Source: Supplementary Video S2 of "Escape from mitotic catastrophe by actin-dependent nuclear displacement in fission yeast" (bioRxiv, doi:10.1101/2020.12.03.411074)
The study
The authors film living fission yeast (Schizosaccharomyces pombe) mutants that arrest in mitosis and ask how the nucleus is positioned during mitosis and what part the cytoskeleton plays. They use temperature-sensitive mutants, drugs and time-lapse fluorescence microscopy.

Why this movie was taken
It is part of the basic description of the cut7-22 mutant. Cut7 is a Kinesin-5 motor needed to build a bipolar spindle; its loss gives monopolar spindles and mitotic arrest. Cells were grown at 27°C, shifted to 36°C for 2 h, then filmed. Magenta shows two markers in the same colour: Cut11-mRFP (nuclear envelope, also found at the mitotic spindle pole body) and mCherry-Atb2 (microtubules). Green is LifeAct-GFP (actin). There is a single panel with one cell lying lengthwise. The printed clock runs from 0 to 44 min, with 0 at the start of filming. No scale bar is visible in the first and last frames.

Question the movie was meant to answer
How do the nucleus and the actin structures behave over time, and where are they in the cell, when Cut7 is inactive?

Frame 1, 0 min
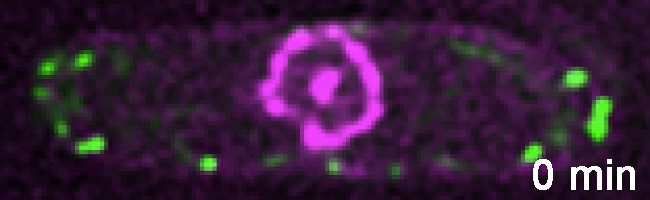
Fission yeast is a rod that grows at its tips and divides at its middle. In interphase, microtubules running along the cell push against the ends and keep the nucleus centred, so the future division site is central too. At mitotic entry these microtubules disassemble and a spindle forms inside an intact nuclear envelope. Kinesin-5 Cut7 normally slides antiparallel microtubules apart to separate the two spindle pole bodies. Without it the poles stay together, the spindle is monopolar and the checkpoint delays anaphase. Actin forms endocytic patches, formin-built cables and, in mitosis, the contractile ring. The experiment asks whether the nucleus holds its position during this arrest, and what actin does meanwhile.

After 2 h at 36°C this cell looks mitotic. No long cytoplasmic microtubules are visible, and a compact bright body lies within the Cut11-outlined nucleus, probably short monopolar spindle microtubules with Cut11 at the unseparated poles; the shared colour prevents telling these apart. The nucleus is still close to mid-cell, its envelope slightly irregular with an indentation or gap on one side. LifeAct marks patches mainly at both tips, with a few along one flank and a faint cable near one end. No contractile ring is evident, so actin still has a tip-growth-like arrangement.

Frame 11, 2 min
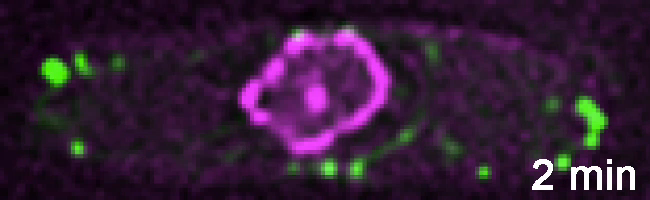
The cell remains arrested: the compact body inside the nucleus persists without resolving into a two-pole spindle, as expected if the poles stay unseparated, though its shrinkage could simply reflect tilting or a focus change. The nucleus has not clearly moved. Its envelope spreads slightly toward both tips and becomes more angular, so this is mainly a shape change. The earlier opening in the Cut11 outline closes by 1 min while a weak stretch appears elsewhere, suggesting uneven Cut11 or an envelope leaving the focal plane rather than a lasting break.

Actin behaves in two ways. Tip patches are rearranged at each minute, consistent with endocytic patches, which in fission yeast last about 20 s (PMC6977972). By contrast, one flank spot beside the nucleus keeps its place from 0 to 2 min and brightens. Repeated endocytosis could do this, but so could actin gathering at the future division site; no matching spot persists on the opposite flank, so no ring is evident. LifeAct also marks a transient cable near one tip and, by 2 min, a curved strand running from the flank patches past one side of the nucleus. It is probably a cable; whether it contacts or pushes the nucleus is unresolved.

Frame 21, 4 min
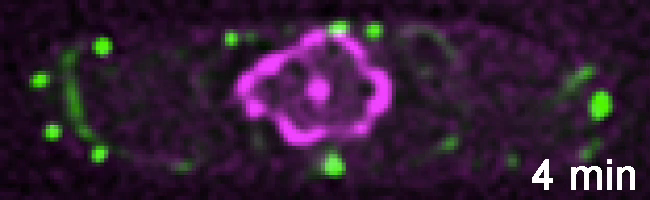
The cell stays arrested with its nucleus in place: the compact body in the nucleus remains single and near its centre, with no sign of two separating poles, and the nucleus shows no net displacement toward either tip. Its envelope keeps changing shape, flattening along one side at 3 min and then becoming lobed, with a blunt point toward one tip, by 4 min. Short monopolar microtubules pushing from inside, actin-based forces from outside or a flexible membrane could each cause this, and a shifting focal plane may contribute.

Most actin remains the faster system. Patches gather into a large cluster at one tip at 3 min, then by 4 min only separate patches remain there, and a curved LifeAct bundle spans that cell end just behind them. It is probably a cable assembled by the tip formin For3, and it lies well away from the nucleus. The strand beside the nucleus has gone by 3 min, supporting a transient cable. The exception is mid-cell: the flank spot beside the nucleus is still in the same place at 3 and 4 min, and by 4 min a bright spot faces it across the cell. In a thin optical section, an assembling contractile ring would appear as such a pair, though a chance pair of patches is not yet excluded.

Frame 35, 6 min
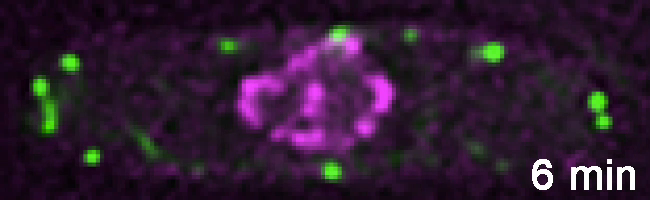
The cell is still arrested with its nucleus near mid-cell, but the structure inside the nucleus changes form. The compact body lengthens across the cell at 5 min and is a short bar by 6 min, its lower end closer to the envelope. Monopolar microtubules may be growing or swinging into view; both ends stay close together, so this is not convincing pole separation. The Cut11 outline fragments along one flank at 5 min, then dims and folds inward by 6 min. Focus drift probably contributes, so envelope rupture cannot be inferred.

The tip bundle is gone by 5 min, when a faint cable arcs from flank patches near the nucleus; it too is gone by 6 min. By contrast, the two LifeAct spots facing each other across mid-cell hold position from 4 to 6 min, far longer than the 20 s or so of an endocytic patch (PMC6977972), and one of them has been there since the start. This favours a contractile ring seen in section, though repeated endocytosis there remains possible.

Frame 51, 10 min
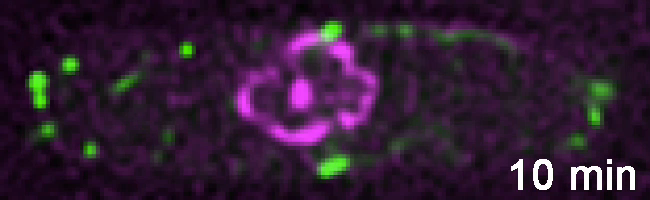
The arrested nucleus begins to shift toward one tip just after the probable ring appears. Between 6 and 9 min its rear envelope draws back toward the ring plane while the face toward that tip stays forward, so the share of the nuclear outline on that side of the ring rises from about 61% to 75%, and it is still 73% at 10 min. The ring sites and cell ends stay put, so this is not cell drift, but in one optical section a reshaped or tilted nucleus could account for part of it.

The facing LifeAct spots persist through every minute to 10 min, while patches at the tips keep rearranging. This strengthens the reading of a contractile ring cut in cross-section. The spots do not move inward, so a ring, if present, has not constricted, and constriction cannot explain the shift.

The short bar collapses to a compact body by 7 min and is only slightly elongated at 10 min, favouring tilting or brief microtubule growth over pole separation. The envelope tapers toward one ring spot from 7 to 9 min, then becomes lobed and notched; anchorage there is possible but unproven.

Cables become more extensive, flanking both sides of the nucleus at 9 min. By 10 min one follows the cortex from near a ring spot into the half the nucleus is leaving, probably formin-built; whether it exerts force is unclear.

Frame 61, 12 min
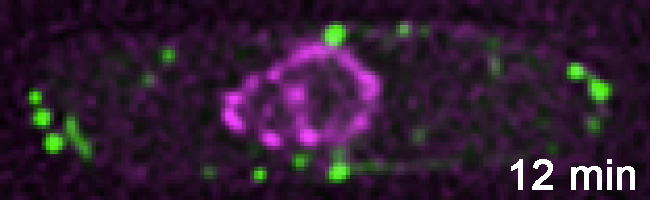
The cell stays arrested, its nucleus keeps the small offset it has gained, and the probable contractile ring is still unconstricted. The two facing LifeAct spots persist and stay about equally far apart, so the ring reading holds.

The notched envelope of 10 min becomes a nearly continuous Cut11 outline by 11 min, arguing against lasting rupture. It also draws out a corner toward one tip, while about three quarters of the nuclear outline remains on that tip's side of the ring, so this is mostly a change of shape. By 12 min that end is narrower and beaded. The internal body, a short bar at 11 min, dims, and a faint strand seems to link it to a bright spot on the envelope near one ring spot. This could be a monopolar microtubule bundle reaching the envelope, but a membrane fold or focus change is also possible.

The cortical cable beside one ring spot breaks up, while another runs from the opposite spot toward the same tip at 11 and 12 min. Ring-associated formin probably nucleates such cables. Both extend into the half behind the displaced nucleus, away from the tip it has shifted toward, so they do not look placed to pull it forward.

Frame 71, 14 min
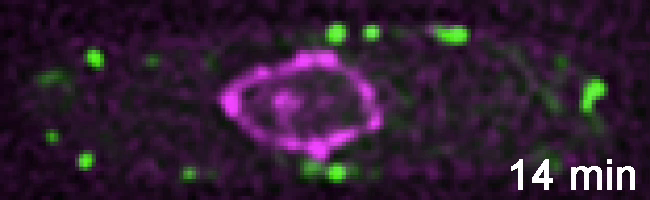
The cell remains arrested and its nucleus holds its modest offset from the ring, while the envelope is reshaped within a minute. At 13 min the Cut11 outline is rounded at one end, notched beside one ring spot and broken in places. By 14 min it is nearly continuous and lemon-shaped, pointed toward one tip, so again lasting rupture is unlikely. A bright Cut11 spot stays next to one ring spot from 12 to 14 min, and the envelope forms a corner there. That could reflect local attachment, an unseparated pole or microtubule pushing from inside; the shared colour cannot decide.

The internal body is diffuse and extends toward the notch at 13 min, then is a small clump with a faint tail, with no two-pole spindle.

The probable ring stays unconstricted. LifeAct broadens along the cortex at both ring sites at 13 min, then partly separates into spots, perhaps endocytic patches gathering beside the ring. The long cable from one ring spot is gone by 13 min, and short cables appear elsewhere without visibly shifting the nucleus.

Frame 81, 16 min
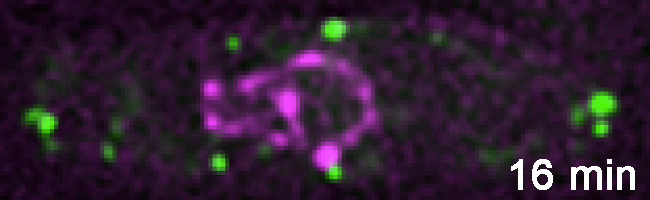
The arrested nucleus extends further toward the tip it has been shifting toward. The half facing that tip narrows into a blunt lobe that reaches clearly farther tipward by 16 min, while the opposite side stays rounded and in place, so stretching rather than bodily travel now adds to the offset, and about 78% of the outline lies on that side of the ring. Cut11 looks beaded and open at the lobe's end, probably because the membrane curves out of focus; no bundle clearly fills the lobe to show microtubules pushing it out.

Inside, the dim clump becomes a bright bar reaching the envelope at 15 min, then a compact body with a tail. This fits a short monopolar microtubule bundle lengthening or tilting, with no convincing pole separation. The Cut11-rich spot beside one ring site persists, brightens and now touches the LifeAct spot, so local attachment there gains support, though it could also be the unseparated poles.

The facing ring spots remain equally far apart. Their neighbouring LifeAct spots disappear, as expected for endocytic patches, while tip patches multiply at 15 min and then thin out.

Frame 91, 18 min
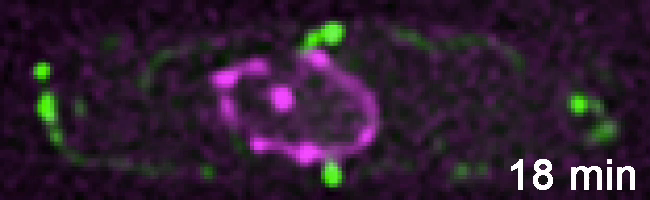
The arrested nucleus relaxes its distorted shape but does not return to mid-cell. The narrow, open lobe of 16 min becomes angular at 17 min and by 18 min has withdrawn slightly and broadened, leaving an oval with a small gap near one ring spot. The lobe itself was therefore partly reversible, yet about 77% of the outline remains on the leading side of the ring, so the nucleus keeps the offset gained so far. The internal body loses its tail and rounds up, so monopolar microtubules have probably shortened or tilted out of the plane; no second pole separates from it.

The Cut11-rich spot that touched one ring spot dims and shifts slightly away, weakening my case for firm attachment there. At the opposite ring spot, LifeAct now extends inward to the envelope, perhaps a cable or neighbouring patch. The ring spots stay equally far apart, so the probable ring is still not constricting.

Patches line one tip at 17 min with a curved cable behind them; by 18 min fewer remain, and long cables follow the cortex on both sides of the nucleus without visibly displacing it.

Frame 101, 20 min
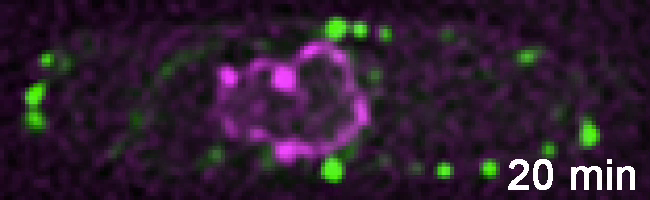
The arrested nucleus edges further to one side of the ring while its envelope folds in around the internal body. At 19 min the body lengthens, with a faint strand running to the envelope; by 20 min it sits at the envelope, at the bottom of a notch where the Cut11 outline had been open at 18 min. Mitotic spindle poles are embedded in the nuclear envelope, so this body probably includes the unseparated poles, with short microtubules attached. Microtubules could be drawing the membrane inward there, though tilting of a folded envelope would look similar. The rear of the nucleus is pointed at 19 min, then rounds and retracts slightly toward the ring plane, leaving roughly four fifths of the outline on the leading side. Faint LifeAct now lies along parts of this retracting rear face, more than along the leading face.

The Cut11-rich spot spreads along the envelope, then lies farther from its ring spot, further weakening the case for attachment. The ring spots remain equally far apart. The long cables vanish by 19 min, and a new faint cable curves through the half ahead of the nucleus at 20 min. Patches gather beside one ring spot and along the opposite flank, showing continued actin turnover.

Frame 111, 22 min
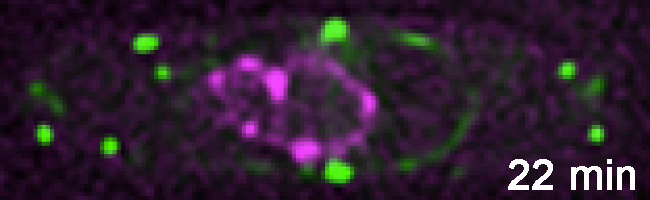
The off-centre nucleus flattens and then bulges again, and actin may be shaping its rear face. At 21 min the envelope is wedge-shaped, its broad rear face nearly straight between the two ring spots, with a LifeAct strand following that face. By 22 min this face is convex again and reaches slightly rearward, while a LifeAct cable arcs from near both ring sites through that cell half, clear of the nucleus. A ring-nucleated cable could have pressed on the envelope and then bowed away or been replaced, but one coincidence cannot show force, and microtubules or refocusing remain alternatives. About 79% of the nuclear outline stays on the leading side of the ring.

The compact body stays at the envelope notch, with a short inward extension, supporting unseparated poles embedded there with short microtubules. The Cut11-rich spot drifts back toward its ring spot, so it looks mobile rather than anchored.

The ring spots stay equally far apart, so the probable ring remains unconstricted, while the patches beside them and at the tips turn over. A curved cable in the opposite cell half at 21 min is gone by 22 min.

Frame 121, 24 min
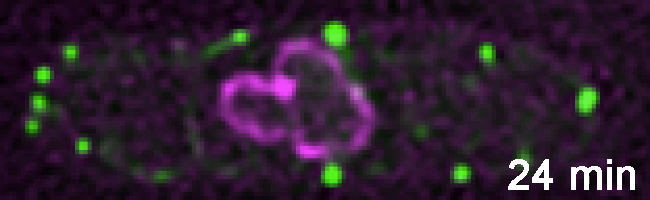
The arrested nucleus becomes clearly two-lobed while keeping its offset from the ring, and the cleft lies at the body that probably contains the unseparated poles. At 23 min a faint curved line runs from this body across the nucleus, bounding the smaller lobe. By 24 min it is no longer distinct, and a nearly continuous Cut11 outline dips sharply to the body. The line could be a bending microtubule bundle or a membrane fold. Short microtubules pulling or pushing at the embedded poles might make the cleft, though seeing a folded envelope in a different plane would look similar. No second pole has moved away, and the smaller lobe has not travelled tipward.

The wide actin arc behind the nucleus is gone by 23 min, but by 24 min a short LifeAct strand runs from one ring site down the rear face of the envelope. The face stays convex and in place, so contact is plausible but no push is visible. Faint LifeAct is more abundant along this rear face than along the leading one. Cables come and go in both cell halves, and patches gather at one tip by 24 min. The ring spots keep their spacing, so the probable ring remains unconstricted.

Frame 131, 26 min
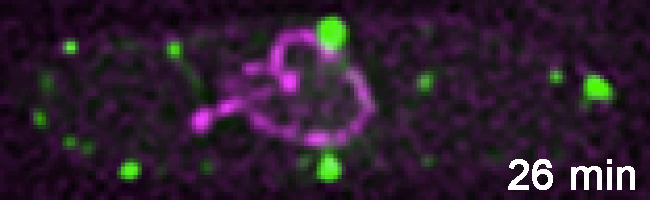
The unseparated poles now appear to send a microtubule bundle across the nucleus that pushes the envelope out toward one tip. At 25 min a straight bar runs from the body in the notch to the far corner of the smaller lobe, which sharpens to a point there. By 26 min the lobe has narrowed to a thin stalk with a bright knob, reaching slightly farther tipward. This is the clearest support yet for microtubules pushing from inside, and makes a bundle likelier for the faint line at 23 min. The knob might be Cut11-rich membrane capping the bundle; a second pole is less likely, since it formed at the lobe's point rather than splitting visibly from the body, though the body is smaller by 26 min.

A LifeAct cable curves to this point at 25 min, and another ends near the stalk at 26 min, so actin contact or pulling remains possible. Behind the nucleus, LifeAct also follows parts of the rear face. Most of the nuclear outline, roughly four fifths, lies on the protrusion's side of the ring, and the rest still crosses the ring plane. The ring spots grow larger and brighter but stay at the cortex, so more actin is probably accumulating before any clear constriction.

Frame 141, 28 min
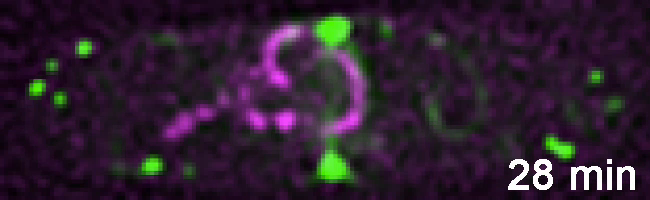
The envelope protrusion keeps growing toward one tip while the body of the nucleus, already off-centre, keeps its position. The outer knob moves tipward by 27 min and further by 28 min, ending as a short rod joined to the nucleus only by faint beads. A microtubule bundle from the unseparated poles, pushing out a narrow membrane tether, is still the likeliest cause, though the bundle is no longer continuous in view. The LifeAct cable that ended near the stalk is gone by 27 min, yet extension continues, weakening the case for actin pulling there.

The Cut11 outline opens at the stalk's base by 28 min, with bright spots on either side. Membrane curving out of focus could explain this, so neither rupture nor pole separation follows.

Actin gathers at the division site. By 28 min the ring spots are thicker and taper inward, although their centres stay at the cortex. A faint LifeAct band spans between them across the nucleus, possibly part of the ring passing over it, and a separate LifeAct arc runs from one ring site along the rounded rear face of the envelope. This is where a cable would have to lie to push the nucleus forward, but the face has not yet given way. Short cables near the ring and tip at 27 min are replaced by a faint loop behind the nucleus.

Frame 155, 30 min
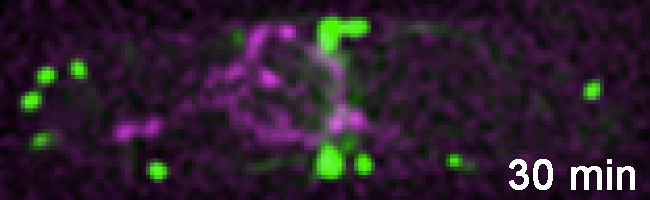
The already off-centre nucleus makes its largest shift so far, in the same direction as its protrusion. The rear envelope draws back by 29 min and flattens almost into the ring plane by 30 min, while the front of the nucleus spreads tipward, so the share of the outline on the leading side rises from about 79% to 93% in two minutes. A reshaped envelope seen in a different plane remains possible, since Cut11 is dimmer and more beaded.

The ring changes at the same time. The LifeAct spots extend inward, and the gap between their inner margins is about a quarter narrower than in earlier minutes, although the outer LifeAct stays at the cortex. This could be the first constriction, or simply a thickening ring. LifeAct also continues along the rear face of the envelope, so actin pressing from behind, by cables or by the ring itself, fits the direction of movement; contact and force are not shown.

The outer rod keeps moving tipward, joined to the nucleus by only a faint trace. If a microtubule bundle in this tether reached the tip, pushing there should drive the nucleus away, so microtubule pushing on that tip does not explain the shift. The inner body, probably containing poles, persists near its earlier place. The LifeAct loop disappears by 29 min, and a faint cable follows the cortex behind the nucleus at 30 min.

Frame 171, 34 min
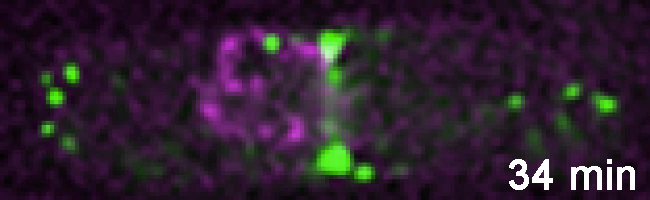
The arrested nucleus keeps its new position beside the probable ring instead of recoiling, supporting real displacement toward the protrusion side. One corner still reaches past the ring plane at 31 min, but by 34 min almost the whole nucleus lies on one side, its rear face diffuse near that plane. The outer rod disappears by 31 min, through retraction, detachment or loss of focus, so a visible tether is not needed to hold the nucleus there.

At 33 min a clear Cut11 outline folds into two lobes, with a bar running inward from the leading face: a microtubule bundle or folded membrane.

Actin behind the nucleus remains the likelier source of force. A curved LifeAct cable lies well behind the nucleus at 31 min and close to its rear by 32 min, though this could be a replacement cable, and LifeAct along the rear face is several times stronger than along the leading face. Early constriction is now more likely: the centre of one ring spot moves inward from 32 min, and the gap between the spots' inner margins is about a third narrower at 33 to 34 min than before 25 min, with a spot and faint band extending between them by 34 min. The ring may therefore be adding to the push, although a thickening or tilted ring could look similar.

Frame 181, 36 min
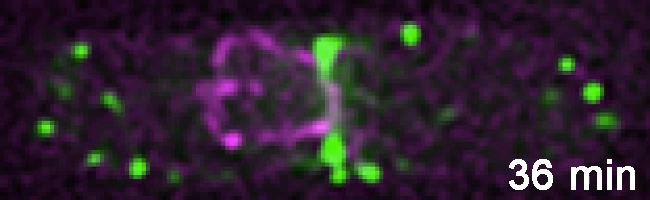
The displaced nucleus settles against the division plane rather than moving further from it, while the probable ring keeps closing beside it. At 35 min a clear Cut11 outline shows the rear face rounded and slightly past the ring plane, so displacement does not keep the nucleus clear of the ring. By 36 min this face is flat along the plane, where Cut11 and LifeAct signals overlap, while the leading face has not advanced. Ring-plane actin probably acts as a barrier or presses on the envelope, though overlap in a thin section does not prove contact.

LifeAct at both ring sites extends inward by 36 min, leaving a gap about half its earlier width, while some remains at the cortex; this strengthens the case for ingression, though clustered patches could look similar. In other studies, cells that septate without completing mitosis cut the nucleus with the septum, and cut cells also accumulate in a cut7 mutant (PMC2953530).

Inside, a short bar reaches inward from an indentation in the leading face, perhaps embedded poles with short microtubules. No bipolar spindle or long cable pushing the rear is evident.

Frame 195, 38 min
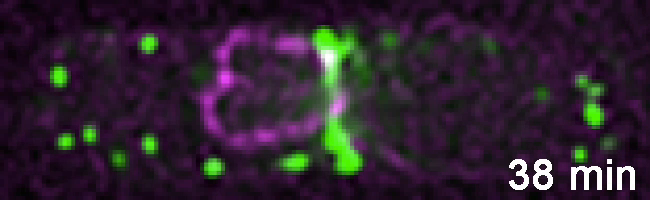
The probable ring now looks more like it is closing against the nucleus, strengthening the case for early ingression. LifeAct at both ring sites extends further inward by 38 min, forming an almost continuous line across the division plane, although the outer LifeAct stays at the cortex and a tilted ring or clustered patches could look similar.

The displaced nucleus meets this plane without being visibly cut. Its rear face bulges slightly past the ring at 37 min, then flattens back along the actin line by 38 min, with Cut11 and LifeAct overlapping near one ring site and a Cut11 spot remaining in the narrowing gap. Ring actin is probably confining the envelope, perhaps trapping a little of it. The leading face holds position, so the nucleus is not escaping tipward.

The internal bar is gone by 37 min, leaving a spot at the leading-face notch, consistent with embedded, unseparated poles. Very faint strands beyond the ring at 38 min might be cytoplasmic microtubules returning as the cell leaves mitosis, but they barely exceed background.

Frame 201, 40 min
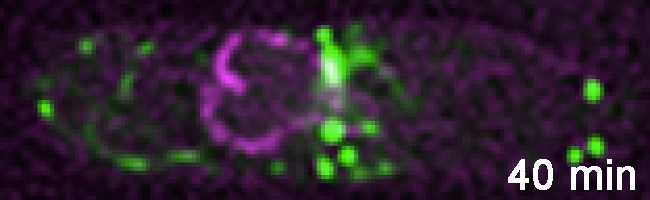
The probable ring keeps closing over the displaced nucleus, and the envelope now narrows toward its opening. The almost continuous actin line of 38 min does not persist: from 39 min a gap with faint, mixed Cut11 and LifeAct signal separates two LifeAct masses well inside the cortex. By 40 min the inner mass on one side is a round spot, with separate spots between it and the cortex. This fits a constricting ring trailed by endocytic patches along the ingrowing septum, though a patch cluster is not excluded.

The lower envelope slopes up toward the gap by 40 min, so the ring is probably pinching nuclear membrane, but no severed piece is visible beyond it. The leading face stays put and by 40 min hooks sharply inward, perhaps around embedded poles and short microtubules.

Patches thin out in the nucleus-containing half as a cable forms along its cortex, ending short of the nucleus. The faint strands beyond the ring remain too weak to identify as returning microtubules.

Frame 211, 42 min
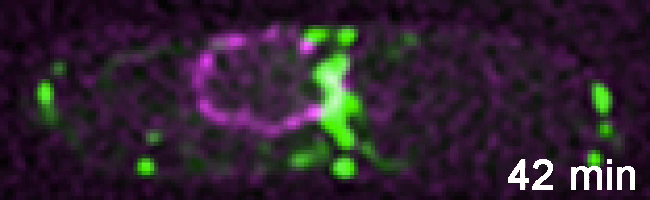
The probable ring now appears to close onto the nuclear envelope. At 41 min a narrow gap still separates the two inner LifeAct masses, with a Cut11 or microtubule spot at its far edge and the envelope converging on it from both sides. By 42 min LifeAct fills the gap with a crooked central mass, partly separated from the cortical spots. This fits late constriction with endocytic patches left along the septum, although the continuous line at 38 min reopened within a minute, so complete closure is unproven.

The lower envelope runs straight into this mass, where the signals overlap, so nuclear membrane is probably trapped there. The nucleus lies essentially in one half; a small Cut11 or microtubule trace still borders the far side of the mass at 42 min, so a little membrane may reach through it, but no separate piece is seen and cutting is not shown.

The inward hook is gone by 41 min, leaving a bright patch at the leading face that fades by 42 min. Embedded poles may have tilted out of view; no bipolar spindle appears. Patches occupy both tips, while the long cable beside the nucleus disappears.

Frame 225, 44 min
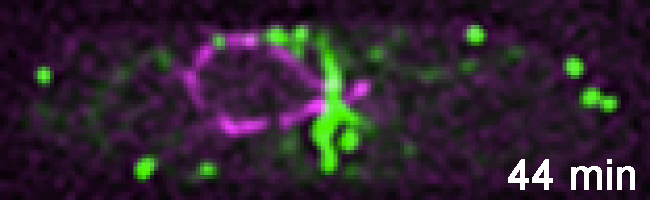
The closing ring now appears to pinch the nucleus rather than merely press on it. At 43 min the rear envelope lies flat along an almost continuous LifeAct line; by 44 min both its sides converge to a point at that line. The Cut11 or microtubule trace beyond the ring stands clear as a spot at 43 min and brightens into a short rod by 44 min, in line with the lower envelope. A piece of nuclear membrane may therefore be caught through the division plane. The rod could instead be microtubules nucleated at the division site: in other studies, the contractile ring carries organizers that nucleate the post-anaphase array (PMC10047812). Severing is not shown.

Most of the nucleus stays in one cell half, its leading face advancing only slightly, with no bipolar spindle. Displacement therefore probably spares most of the nucleus, but not all, from the septum. LifeAct branches beside the ring and rearranging tip patches show continuing actin turnover, without a cable visibly pushing the nucleus.

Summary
In interphase fission yeast, microtubules centre the nucleus. Here, without Cut7, the spindle poles apparently stay unseparated inside a persistent nuclear envelope, and no bipolar spindle appears in 44 min. Most actin turns over each minute as patches and cables, but one mid-cell flank spot persists from the start and another faces it from 4 min: probably a contractile ring in section. The nucleus then leaves mid-cell in steps. The share of its outline on one side of the ring rises from about 60% (0–6 min) to 73% (8–14 min) and 79% (20–28 min) while the ring is not clearly constricting, then from 79% to about 98% at 28–33 min as the ring's inner margins begin to converge. The envelope deforms throughout, and at 25–30 min a probable microtubule bundle pushes out a tether. The ring gap halves by 36 min, reopens slightly after 38 min, and LifeAct spans the division plane by 42–44 min, with the rear envelope tapered to a point.

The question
The movie answers where the nucleus and actin go clearly for this cell, but what moves the nucleus only partly. Displacement starts within minutes of the ring spots' appearance and before visible constriction, so constriction cannot start it, though it may add force from about 29 min. From 20 min LifeAct builds up along the rear face of the nucleus but not the leading face, which fits ring-linked cables pushing from behind; contact and force are unproven. In a companion movie, a latrunculin-treated arrested cell kept its nucleus near its starting place, while another untreated arrested cell kept its nucleus central and was pinched in two, so displacement is not inevitable. One cell, one optical section and a shared microtubule/envelope colour limit the answer.

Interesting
First, the tether (25–30 min) points the way the nucleus moves, but displacement began long before it and outlasts it (moderate confidence in microtubules, low in a role in displacement). Separate colours for Cut11, a pole marker and tubulin, with and without microtubule depolymerisation, would test this.

Second, the ring closes without a bipolar spindle. Its wait of roughly 25 min need not be long: wild-type rings elsewhere constricted about 35 min after their nodes appeared (PMC10047812). Checkpoint slippage or septation despite arrest could allow closure (low confidence in either). Imaging cyclin B and septation-network reporters, with and without Mad2, would separate these.

Third, a rod in the shared colour lies beyond the closing ring at 44 min, in line with the tapered envelope. It could be trapped nuclear membrane or division-site microtubules (low confidence in either). Longer z-stack imaging with histone and nucleoplasmic markers would show whether the nucleus or its DNA is cut.

